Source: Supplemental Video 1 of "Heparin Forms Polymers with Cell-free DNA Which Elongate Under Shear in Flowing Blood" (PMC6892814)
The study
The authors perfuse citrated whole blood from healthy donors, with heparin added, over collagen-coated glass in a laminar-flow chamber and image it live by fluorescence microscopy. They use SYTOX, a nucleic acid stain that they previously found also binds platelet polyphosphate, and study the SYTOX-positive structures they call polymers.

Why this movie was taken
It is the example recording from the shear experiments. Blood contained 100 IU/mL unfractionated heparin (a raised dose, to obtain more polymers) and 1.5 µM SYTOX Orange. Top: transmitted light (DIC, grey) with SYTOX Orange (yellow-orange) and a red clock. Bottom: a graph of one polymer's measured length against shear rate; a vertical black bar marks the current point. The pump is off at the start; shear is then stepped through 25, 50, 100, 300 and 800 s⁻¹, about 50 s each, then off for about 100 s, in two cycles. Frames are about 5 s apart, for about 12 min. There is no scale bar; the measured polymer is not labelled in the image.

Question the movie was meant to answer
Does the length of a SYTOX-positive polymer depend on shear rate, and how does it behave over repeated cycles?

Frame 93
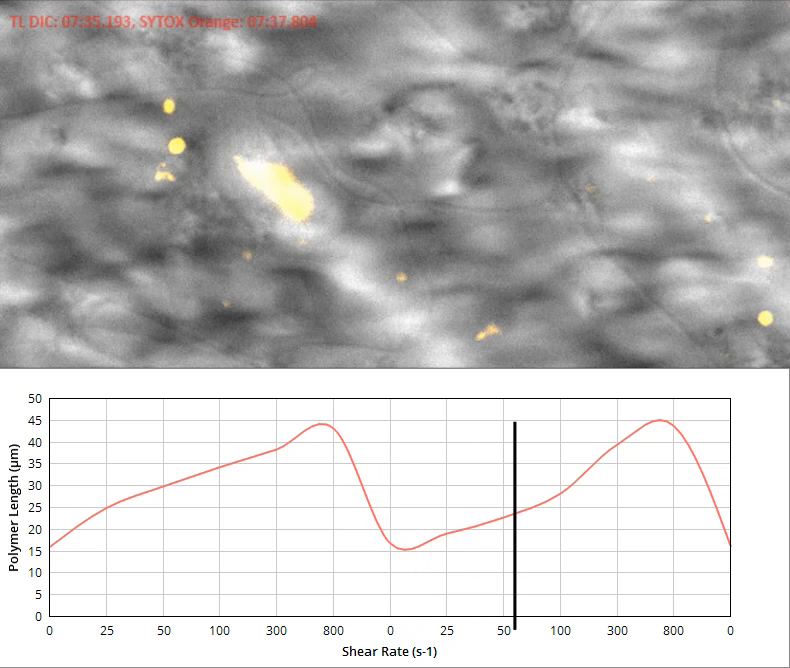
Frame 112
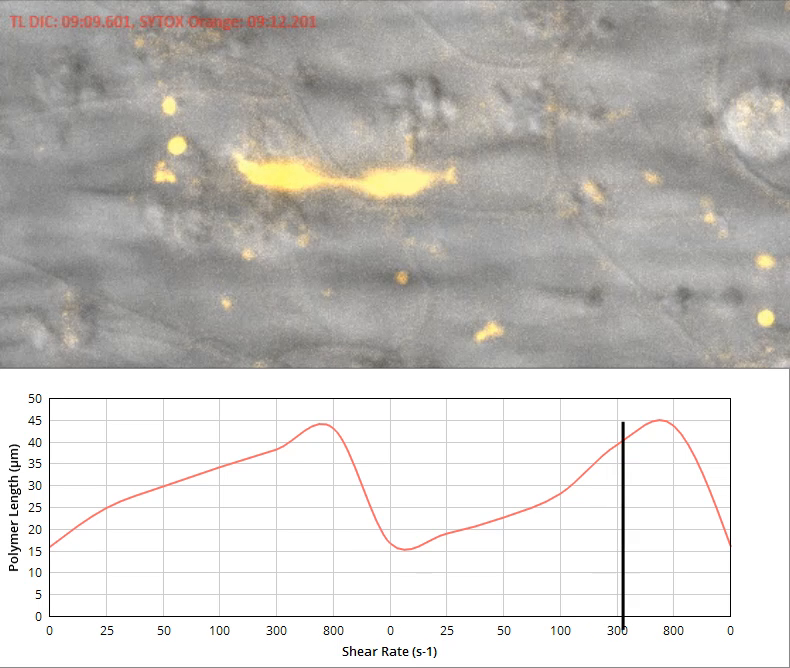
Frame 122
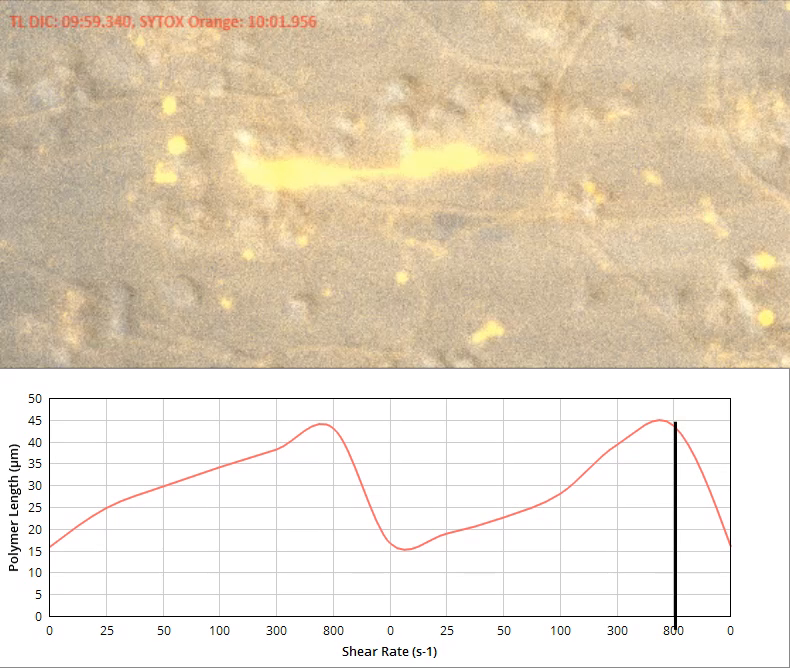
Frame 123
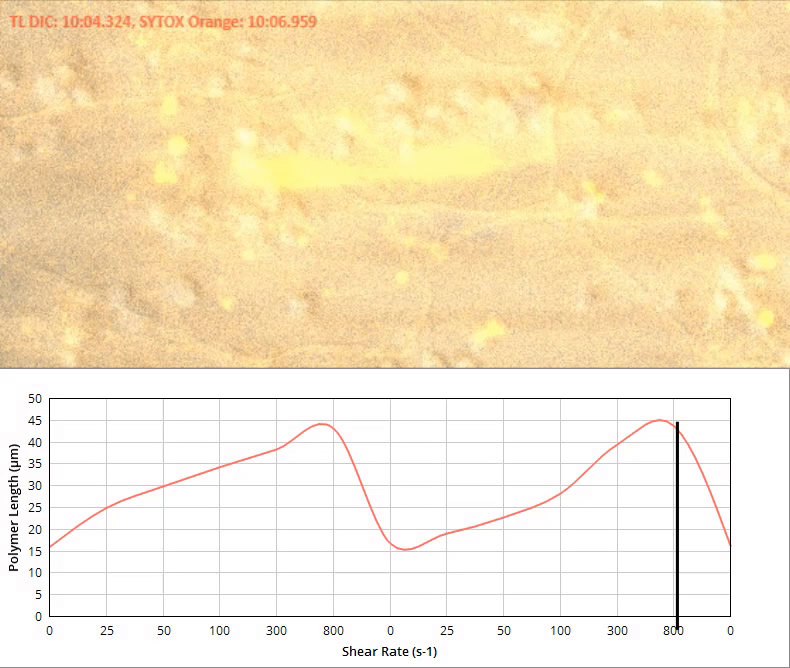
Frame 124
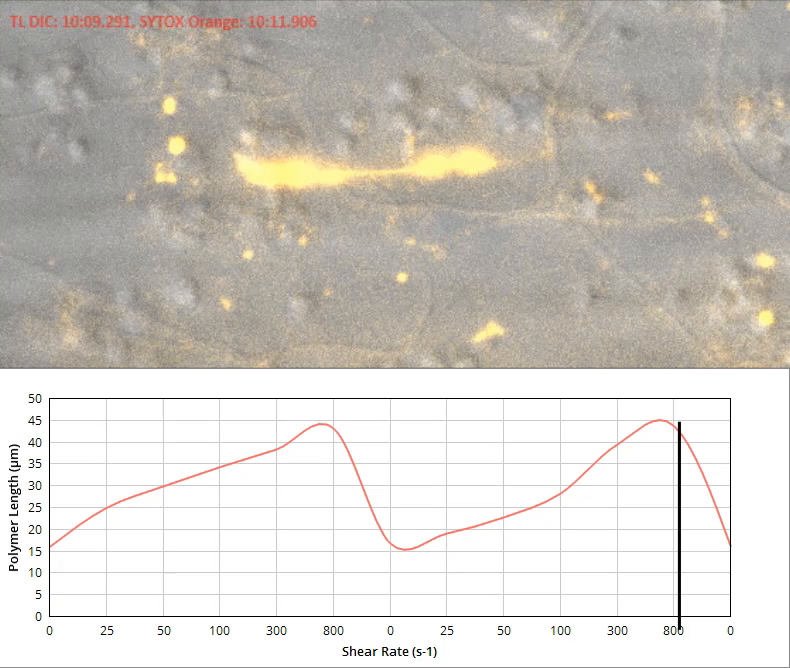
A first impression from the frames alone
Second stretch starts late and reaches the same maximum: history-dependent extension with threshold-like behaviour. Seen: at scheduled low and intermediate shear the recoiled body is shorter and narrower than in cycle 1 and stays one piece without a waist, yet by frame 122 it reaches about the same extension. My step averages with thread (about 21, 28, 34, 40, 44 µm, then 19, 22, 29, 38, 44 µm) look roughly linear in log shear in cycle 1 and more sigmoidal in cycle 2. Inference: recoil may form extra weak contacts (tighter refolding, sticky DNA-histone or polyphosphate-protein bonds, newly bound platelets) that must open first, while the backbone length is unchanged. Ordinary material softening would give the opposite order. Alternatives are pump timing, tilt toward the lumen, or shielding of the body by nearby deposited cells.

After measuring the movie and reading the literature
DNA-heparin strand stretches later on second flow cycle
One DNA- and heparin-containing strand stuck in flowing blood was shorter at low flow during its second stretch and then largely caught up; this is one strand, the source paper already plots it, its average of 12 strands shows little lag, and the cause cannot be told from this movie.

This concerns one strand in one movie, and its cause is untested. The strand is an anchored SYTOX-positive body that flow draws into two lobes joined by a waist. The first reader said its second stretch starts late and reaches the same maximum.

The lag is seen at all three low steps. Late in the 25, 50 and 100 s⁻¹ steps the body measured 14.0, 20.5 and about 26 µm in cycle 1 and 10.3, 14.7 and 21.4 µm in cycle 2. The microscope was refocused between frames 27 and 28, but frames in the same plane still differ, about 22.7 against 16.4 µm. At 800 s⁻¹ the lobe end reached 31.0 and 31.9 µm; with the faint tip, cycle 2 was about 3 µm shorter. The body was wider in cycle 2, not narrower, and a waist was visible by frames 94-97.

The proposed cause is extra weak bonds formed during recoil. Nothing here tests bonds. The strand formed under flow, and the pump was off about two minutes before recording, so cycle 1 was not a first stretch and followed a longer rest. The resting body looked larger, not tighter. Length creeps within steps while shear rises with time, so a threshold cannot be separated from a ramp delayed by about 40 s.

I favour a different resting pose plus weaker local flow, at only about 45%. In cycle 2 the body lay about 25° across the stream until 50 s⁻¹ and was straight by 300 s⁻¹. Red-cell streaking was lower at 50 and 100 s⁻¹. My own tests weaken this. Streaking did not differ at 25 s⁻¹, where the gap was already about 5 µm; the share flow could explain ranged from none to all with image zone; and once the time trend was removed, cycle 2 length followed neither tilt nor streaking within steps. Tilt may be a result of low pull.

The source paper draws this lag in Fig. 3a without comment. Its 12-strand mean in Fig. 3b is only about 1 µm lower in cycle 2 at low shear, with SD near 15 µm; significance over baseline starts one step later, so a small general effect is possible (my reading). History-dependent polymer stretching and shear thresholds of anchored globules are known. What remains new is a remark on one curve. Several strands with measured near-wall flow, z-stacks and varied rest times would be needed.

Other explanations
1. Extra weak contacts or refolding during rest (first reader). About 15%. For: delayed extension, nearly equal lobe-end maximum, gap at 25 s⁻¹ without a detectable flow difference. Against: Methods say the pump was off about 2 min before recording, plus about 50 s recorded, so rest before cycle 1 (about 170 s) exceeded rest before cycle 2 (about 100 s), and the strand had formed under flow, so cycle 1 was not a first stretch. The resting body was larger, not tighter (9.3×5.3 vs 7.6×4.35 µm; gain and focus dependent). Bond opening is untested.
2. Added mass or platelets stiffening the body. About 10%. For: larger apparent size at rest. Against: similar apparent volume at 800 s⁻¹ (220 vs 207 µm³). No platelet label.
3. Out-of-plane tilt with equal true length. About 10%. For: hazy edges, no z-stack. Against: matching 10 to 16 µm needs about 50° (arithmetic) through the whole step.
4. Chance variation of one strand. About 15%. For: n=1, large swings between frames, small lag in the 12-strand mean. Against: present at all three low steps.
5. Artefact of display, refocus or segmentation. Under 5%. Lag persists in matched focal planes and in the authors' own curve.
Shape: length creeps within steps while shear and time rise together, so 'threshold' and 'log-linear' cannot be told from a ramp delayed by about 40 s (best shift 8 frames). Streaks appear about 3-5 frames after the step in both cycles, so a 40 s late pump is unlikely.

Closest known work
Nearest: PMC6892814 (opened), the source, plots the same strand and a 12-strand two-cycle mean. Left as new: only the remark on the lag, plus tilt, width and refocus measurements.
PMC8774537 (opened, passages): soft polymers and single DNA show history-dependent deformation; very long chains show conformational hysteresis. Same idea; differs in single molecules, extensional flow, up-versus-down loops.
PMC6403890 (opened, passages): simulated grafted collapsed polymers stay folded below a critical shear, then partly unfold. Resembles a threshold; no cycles.
PMC12377632 (opened, passages): tethered DNA in shear with PEG-induced attraction; no cycling in passages read.
PMC9800590 (opened, passages): NETs slow flow near the wall; no strand cycling in passages read.
PMC9481575 (opened; my search words found nothing relevant).

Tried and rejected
Thresholds 60 and 80 lose the distal half in hazy frames, so lengths use threshold 40 with the lobe end as a check. The first wall-dot measurement caught the wrong dots and was redone. Streak orientation was dominated by DIC shading and not used. Apparent volume changes with display gain (60 to 220 µm³ within cycle 1), so it is weak evidence. My first estimate that flow explains a quarter to a half of the gap used one zone and one filter; over four zones and two filters it was unstable and is withdrawn. No duplicated consecutive frames. Nine literature searches found no report of first-versus-second-cycle lag in such strands.

